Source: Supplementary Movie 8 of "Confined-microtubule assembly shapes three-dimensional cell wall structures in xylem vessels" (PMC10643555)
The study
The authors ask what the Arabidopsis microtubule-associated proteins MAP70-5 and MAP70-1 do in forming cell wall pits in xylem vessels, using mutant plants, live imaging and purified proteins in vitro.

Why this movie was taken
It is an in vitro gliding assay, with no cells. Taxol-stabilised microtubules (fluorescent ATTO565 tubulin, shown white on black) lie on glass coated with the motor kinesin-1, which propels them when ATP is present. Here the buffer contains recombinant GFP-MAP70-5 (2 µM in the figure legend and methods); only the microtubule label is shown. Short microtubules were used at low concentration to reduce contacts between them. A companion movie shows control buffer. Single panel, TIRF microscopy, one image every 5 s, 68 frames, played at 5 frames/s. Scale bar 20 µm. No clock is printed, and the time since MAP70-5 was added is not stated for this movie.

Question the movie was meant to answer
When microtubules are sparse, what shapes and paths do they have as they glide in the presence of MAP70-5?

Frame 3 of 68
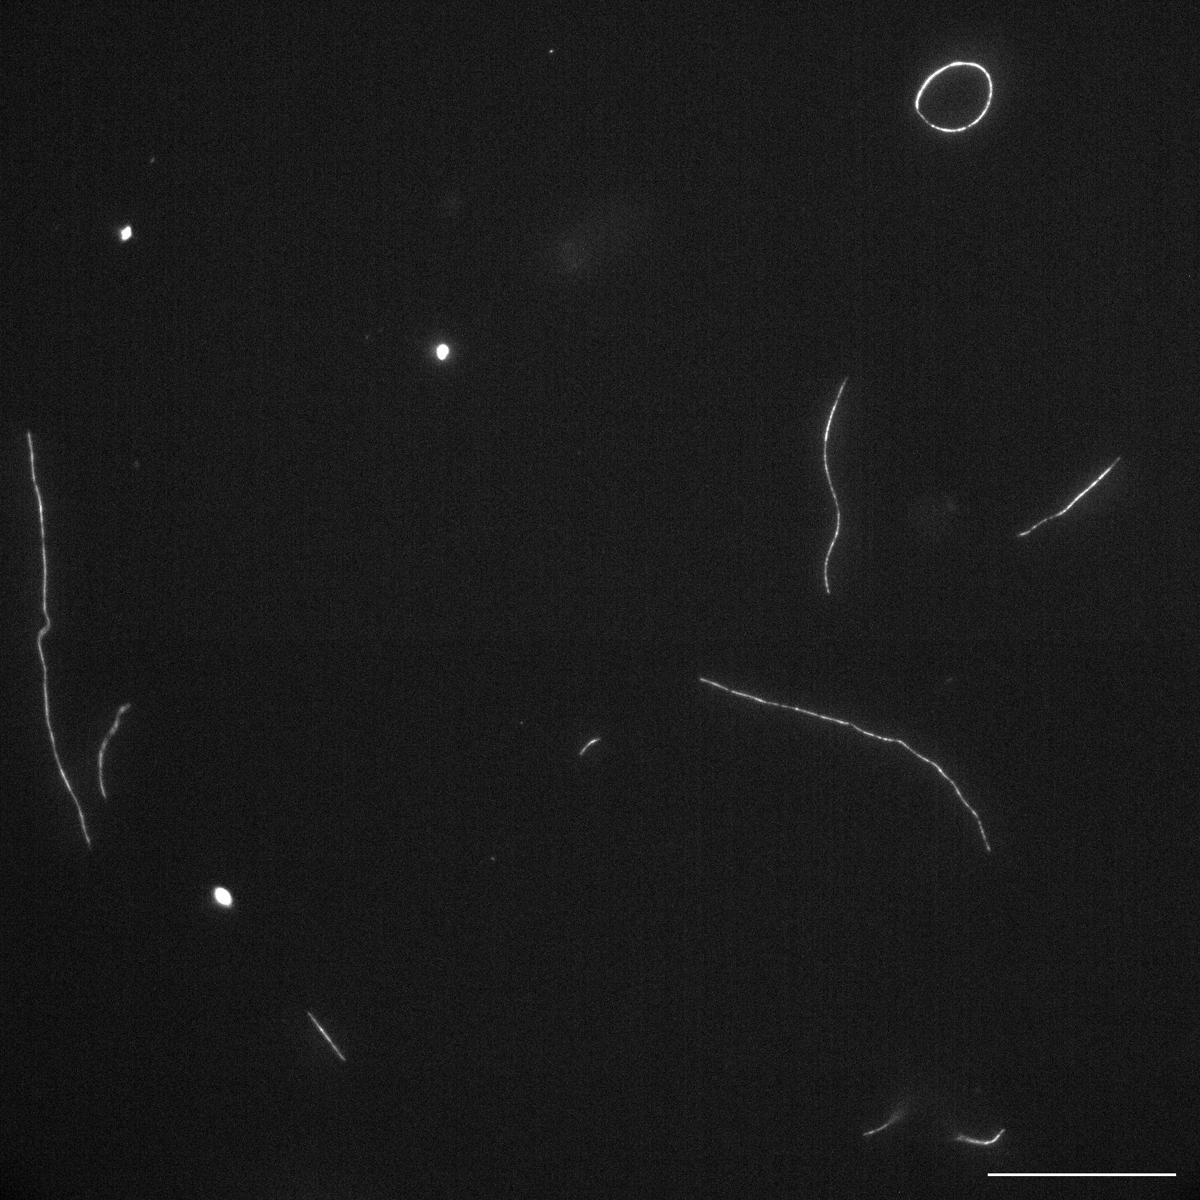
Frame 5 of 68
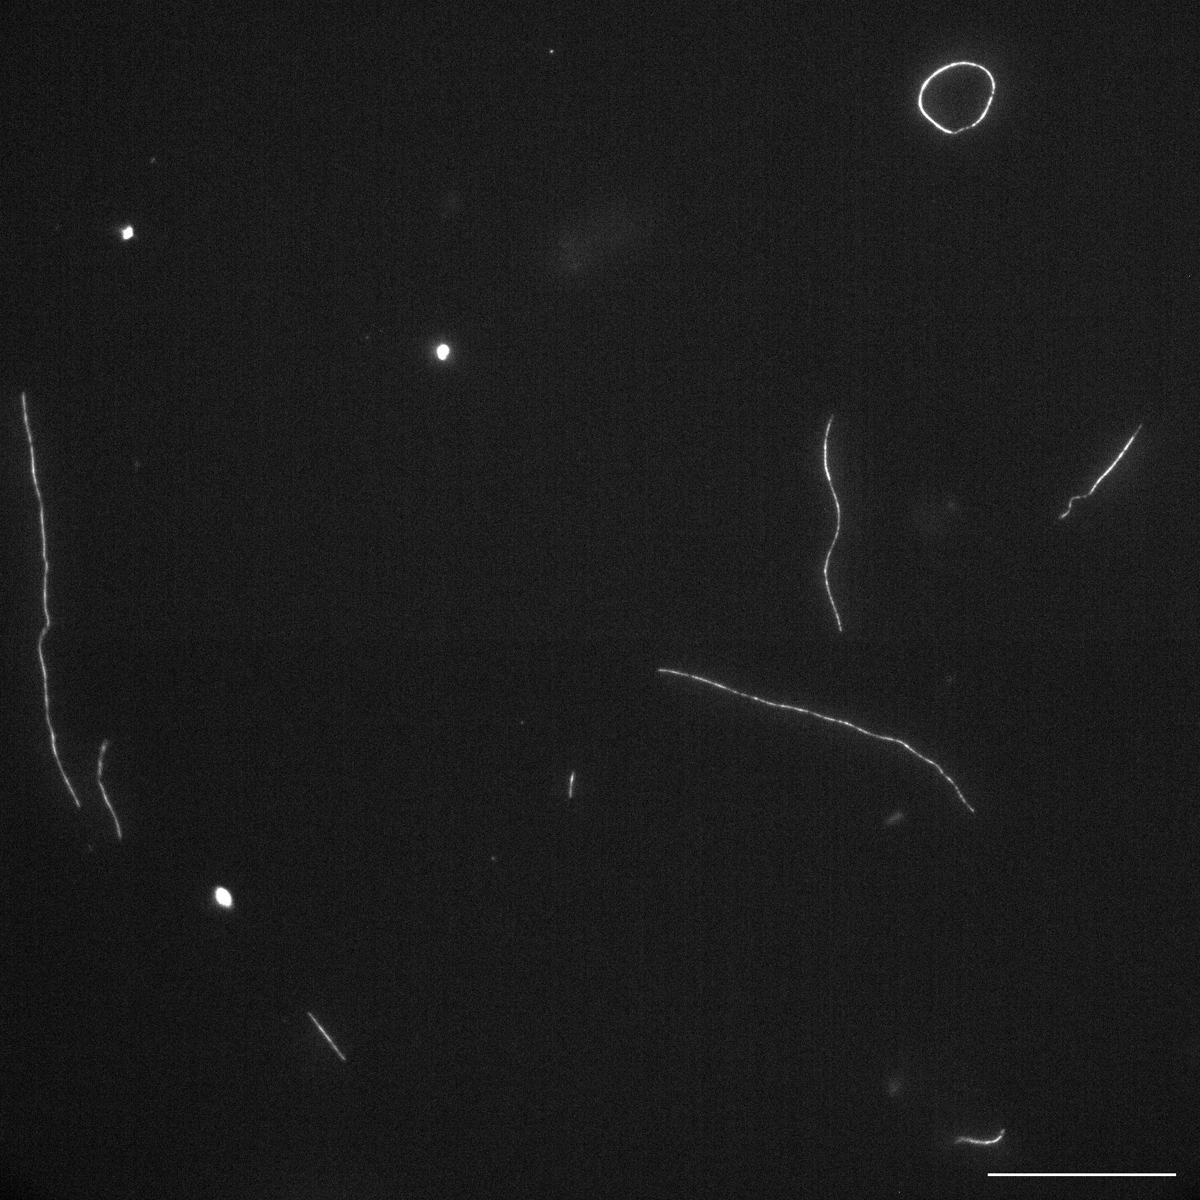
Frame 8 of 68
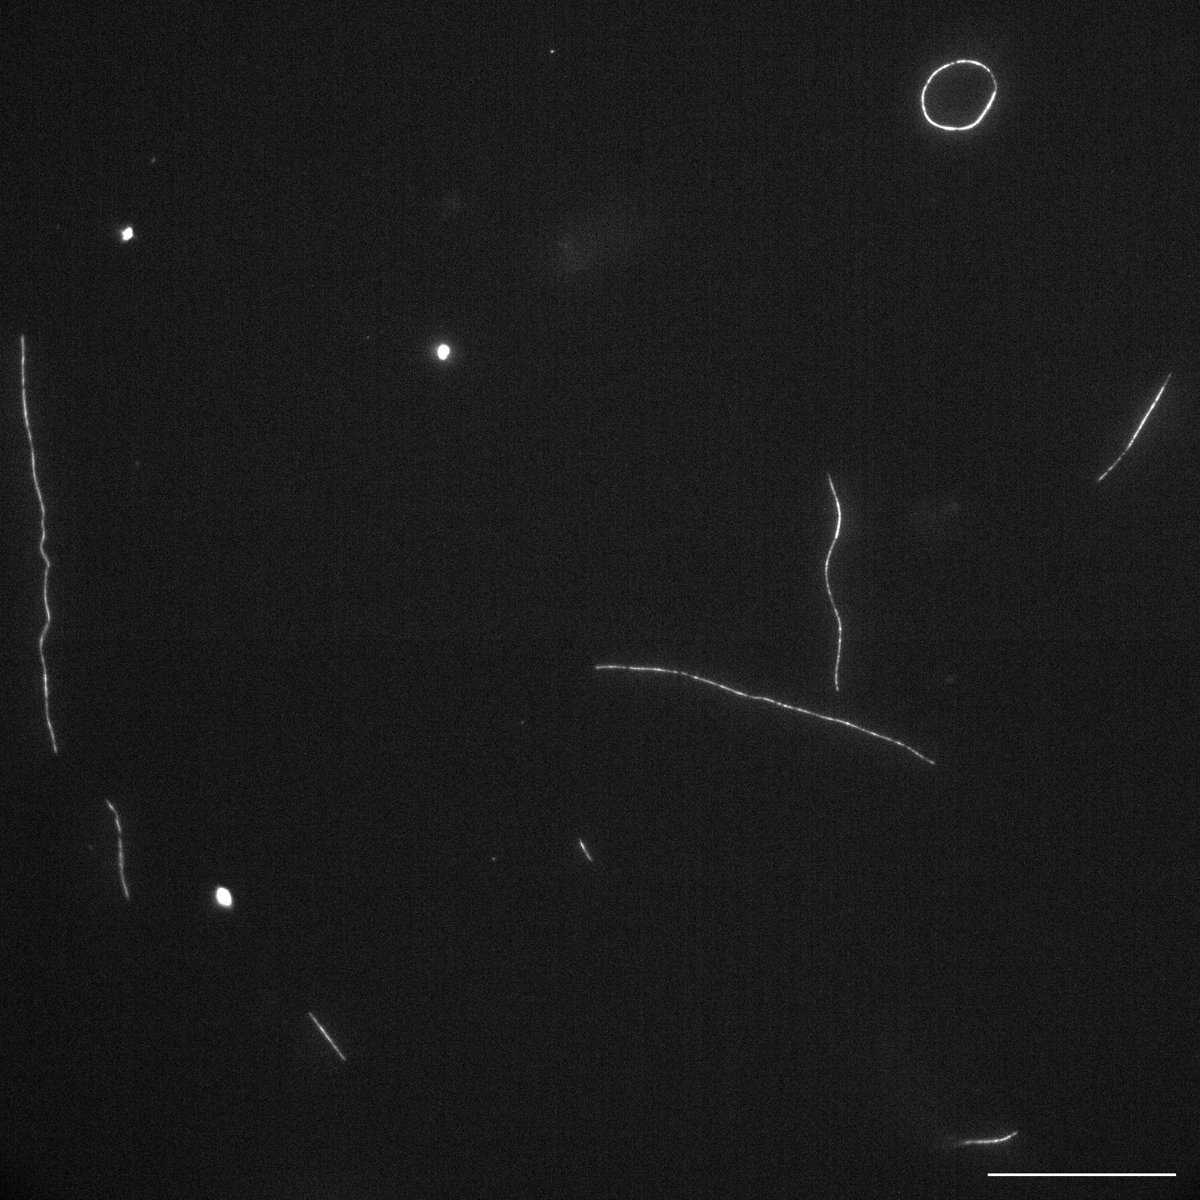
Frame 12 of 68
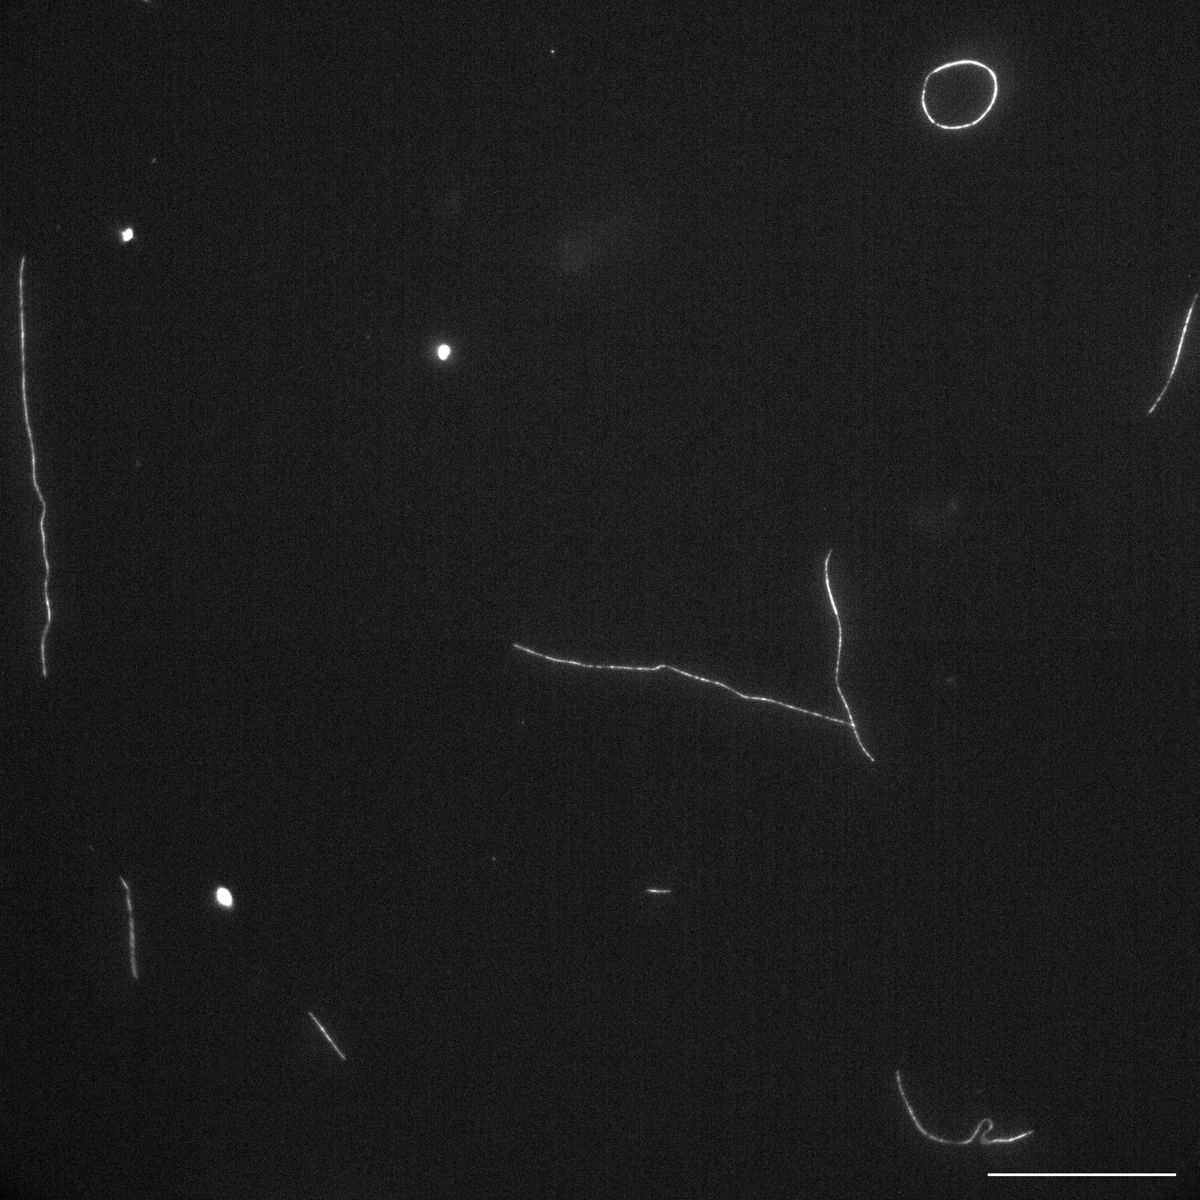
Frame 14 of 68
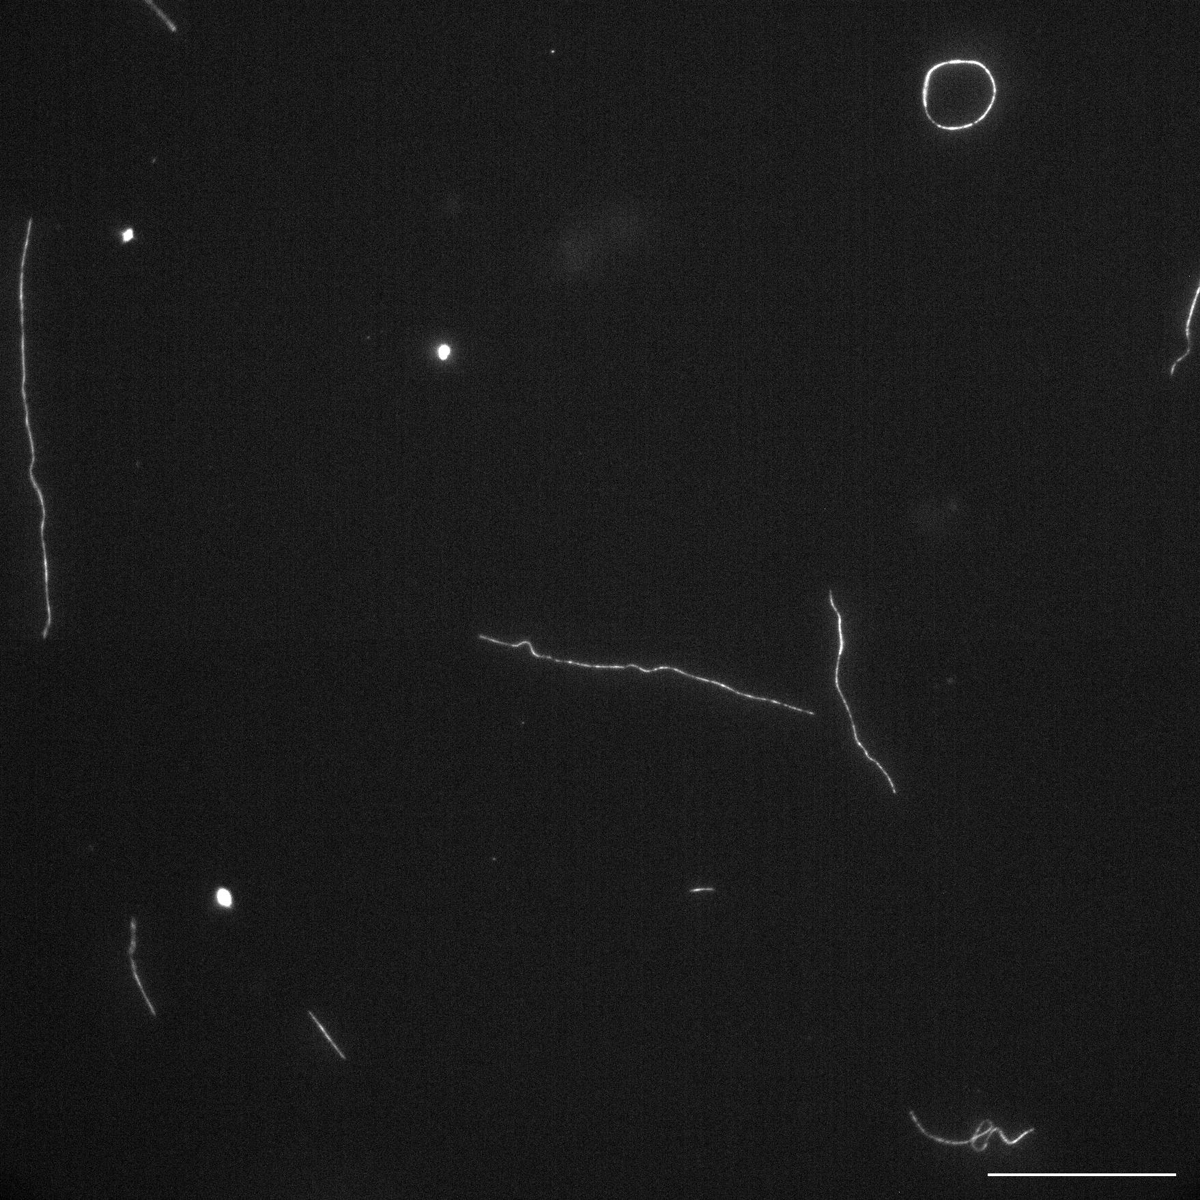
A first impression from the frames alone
Tails buckle repeatedly and spring straight while the fronts glide on unhindered. Seen: the filament below the ring crumples its last few micrometres around frames 23-33, 41-48 and 56-57, with straight intervals between, over a path of tens of micrometres; the right-edge filament (frames 3-6, 14) and the lower-left one (about 29, 37-39) do likewise. A fixed surface defect cannot explain recurrence in one travelling tail. A pinned front should compress the region behind the front, and a pinned tail should be stretched. Zigzags at the tail mean the tail is driven faster than the section ahead. Inference: the trailing, plus-end segment may differ from the rest, for example in MAP70-5 coverage, lattice type or protofilament number, and so be faster or softer. Transient drag along the mid-body is the simpler alternative.

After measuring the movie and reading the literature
Kinks form mid-microtubule and leave through the tail
In one movie of motor-driven microtubules with the plant protein MAP70-5, 19 of 22 bouts of kinking began behind the front third of the filament, usually near the middle, and each kink then stayed almost still on the glass while the filament slid through it, so the tail looked crumpled and then straight again.

Kinesin-1 moves microtubules minus end first, so the tail is the plus end. The first reader saw tails crumple and straighten while fronts glided on. That is real in all three filaments named. In the top-right one the rear third is about five times more curved than the front third, with six bouts between frames 22 and 57.

What the pixels add is where kinks come from. With fixed rules and neighbouring births merged, 22 bouts were found in 6 of 9 filaments; 3 began in the front third, 12 in the middle and 7 in the rear. Once formed, kinks stay nearly still on the glass while the filament slides through at about 0.4 µm/s. 'Springing straight' is largely the tail leaving the kink. So the tail itself need not be special.

I first read the kymographs as showing a fixed material site in each kinking filament. A stricter test does not uphold this in general: onsets cluster in 2 of 4 testable filaments at one threshold and in none at a lower or higher one. The lower-left filament is the best example, with six bouts starting at 5.4-6.8 of 10.6 µm.

In the one traceable control, 0 of 7 filaments had three or more bouts against 4 of 9 here. That is one movie per condition, so dependence on MAP70-5 is untested. Salt and sucrose come with the protein, and the anti-GFP surface could capture GFP-MAP70-5 and add drag.

The cause is not shown. Four filaments have a rear advancing 3-6% more than the front, but this is mostly the growth of the kinks themselves, and between bouts it falls to 0.002-0.009 µm/s. The two longest filaments kink without any excess. Fronts show no clear slowing at 5 s sampling. A filament with a slower leading stretch would behave like this, as engineered two-isotype microtubules do, and the bright-front filament, dimming to 0.44 where it kinks, may be double in front. Drag or uneven motors acting on uniform filaments is almost as likely.

Fig. 6 and Supplemental Fig. 6 give shapes, rings and pooled persistence lengths, and do not report where kinks start. I rate this a new case of a known kind, of modest interest. Needed: GFP-MAP70-5 on the same filaments, polarity marks, faster imaging, non-GFP protein with matched salt, and repeat movies.

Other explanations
1. Transient drag or uneven motors on uniform filaments (0.35), including GFP-MAP70-5 caught by the anti-GFP antibody holding GFP-kinesin, or the salt and sucrose added with the protein. For: fixed-site clustering is weak once bouts are merged, excess advance is confined mostly to bouts, and it could explain absence in control. Against: would not obviously favour middle and rear in 19 of 22 bouts, nor the six tight onsets in the lower-left filament.
2. A local soft or damaged spot (0.15). For: tight onsets in 2 of 4 filaments at one threshold; a label minimum near onset in tracks 14 and 7 (noted after the fact). Against: same threshold dependence; no stiffness measured.
3. The whole plus-end tail differs, as first proposed (0.07). Against: only 7 of 22 bouts start in the rear third.
4. Fixed surface obstacle, or tracing or focus artefact (0.03). Against: onsets at many lab positions; shapes visible by eye; the tracker detects collision kinks in control track 12.

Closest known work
PMC10505170 (opened) is nearest: taxol microtubules made of two isotype segments; when the slow segment leads, the faster trailing segment deviates sideways, meanders and 'beats'. Same: wavy rear behind a moving front. Differs: engineered isotypes, no MAP, larger loops. Left as new: mid-to-rear kinking in not deliberately segmented microtubules in a MAP70-5 movie, with cause unknown.
PMC9719553 (opened): pinned leading tips give fishtailing and buckling near the front; here no pinned front was seen.
PMC13159159 (opened): anchored microtubules, with high curvature travelling from the anchor to the free end; here no anchor.
PMC8866476 (not opened; listed): path v filament persistence length.
PMC10643555: source paper, opened.

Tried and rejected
- A repeated material site as a general claim: withdrawn after the merged-bout test. Central 38 µm filament bouts began at 17.0, 14.7 and 4.4 µm (threshold 0.35) and 24.5, 16.3, 7.3 and 17.0 (0.5).
- Steady rear-front speed mismatch: mostly confined to bouts and absent in the longest filaments.
- Front stalling: not detected.
- Brightness step as a marker: clear only in the bright-front filament, 0.44.
- Rear-biased curvature in every filament: no. Tracks 3, 20, 23 show rear below front in most frames; tracks 13 and 18 peak in the middle third.
- 3 of 9 filaments contradict generality: tracks 16/23 and 21 had no bout, 11/20 one near the front (threshold 0.35).
- Fixed surface defect: onsets at many lab positions.
- Dense Movies 5 and 6: untraceable.

